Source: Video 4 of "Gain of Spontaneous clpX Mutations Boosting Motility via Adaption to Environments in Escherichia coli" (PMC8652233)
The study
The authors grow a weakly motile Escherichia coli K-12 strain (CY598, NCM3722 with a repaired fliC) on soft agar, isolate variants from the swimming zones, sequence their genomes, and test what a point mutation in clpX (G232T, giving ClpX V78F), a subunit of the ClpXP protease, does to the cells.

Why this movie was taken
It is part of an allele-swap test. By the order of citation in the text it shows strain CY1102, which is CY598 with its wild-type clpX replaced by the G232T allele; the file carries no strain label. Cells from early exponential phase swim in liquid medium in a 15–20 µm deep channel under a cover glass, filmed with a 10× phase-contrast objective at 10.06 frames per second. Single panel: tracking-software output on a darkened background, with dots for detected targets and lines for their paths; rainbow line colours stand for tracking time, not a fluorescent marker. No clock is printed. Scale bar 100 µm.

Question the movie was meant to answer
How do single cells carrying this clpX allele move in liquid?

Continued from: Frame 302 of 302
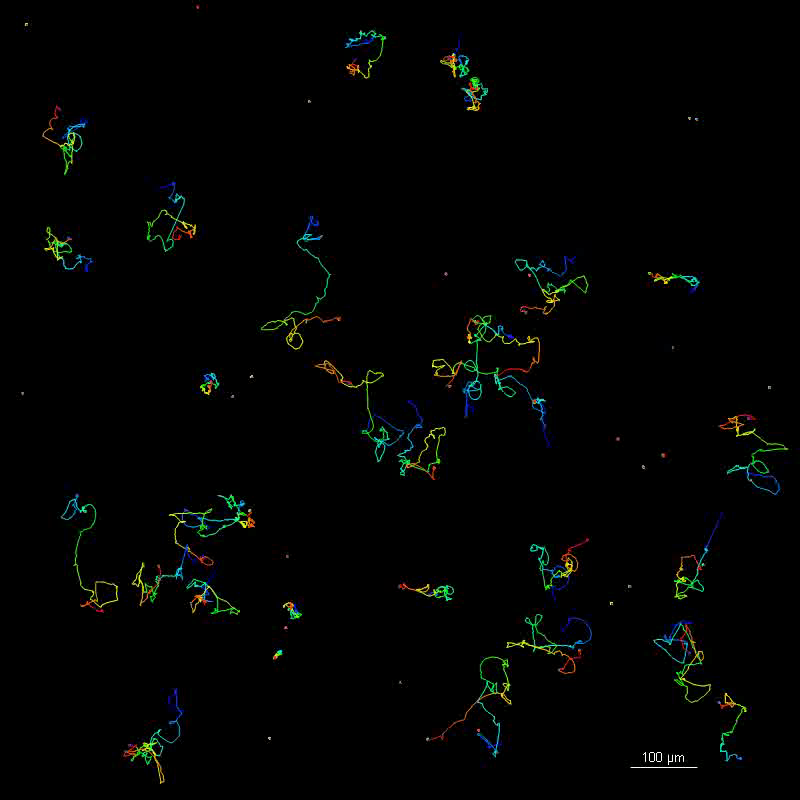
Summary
This E. coli population holds two groups: cells that swim with working flagella, and targets that stay put. In E. coli generally, proton-driven motors turn a flagellar bundle to push a run, and clockwise switching breaks up the bundle and re-aims the cell. FlhD4C2 controls how much of this machinery is built, and ClpXP degrades FlhD4C2 in enteric bacteria [PMC5930307].

By 1.2 s several cells are already running at roughly 15–30 µm/s. By 5 s about 30 of the 54 targets have moved more than 10 µm, with bends and reversals, and by 17 s the same number, about 30, have drawn extended or tangled paths. Sharp corners suggest tumbles; smooth loops of about 8–20 µm radius suggest drag from the glass. Several cells pause for 1–4 s and then run at full speed, so their motors had kept their power. Two swimmers halt for longer: one moves again after nearly 10 s, the other stays put for its last 17 s. At 30 s swimmers are still running, but most lie within about 150 µm of their starts. About 20 targets never visibly leave their places.

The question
Cells presumed to carry the clpX allele swim actively in liquid, alternating runs at about 20–30 µm/s with frequent turns, loops and pauses. Roughly 60% of targets swim, including a few confined cells. The movie answers the question clearly as a description of movement: frame 53 shows runs and reorientations, frames 168 and 193 show their persistence, and frame 302 shows the full paths.

It answers only partly whether the allele causes this motility. No parent cells are shown here, the file carries no strain label, and neither flagella nor FlhD4C2 is visible. In two of the study's companion recordings, also without strain labels, only one or two of 40–50 targets travel more than 15 µm, as a weakly motile parent should; that contrast supports the allele only if those recordings are the controls. Tumbles also cannot be separated reliably from glass contact.

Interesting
Swimmers spread little for their speed. Median net displacement by 30 s is about 60 µm (root mean square 80 µm), below my rough expectation of nearly 200 µm for wild-type run-and-tumble swimming. They may tumble often, or be held by the glass. Selection may add to it: no path enters or leaves the field, so the display may keep only cells that stayed in view. I am moderately confident of the shortfall but not the cause. Tracking in a deeper chamber, with a non-tumbling ΔcheY control, would separate these.

Most still targets move less than free diffusion predicts, so they are probably attached cells or particles; the swimmer that halted for good shows that a flagellated cell can join them. One target differs: it wanders about 10 µm by the end, closer to diffusion, and could be a free non-flagellated cell. Confidence is low. Flagellar staining with a viability dye would test both.

Pauses ending in full-speed runs probably reflect reversible adhesion, with moderate confidence; clustered tumbles are an alternative for the short ones, but hardly for a 10 s hold. Fluorescent flagella filmed at high speed near and far from glass would show whether the bundle stays together.

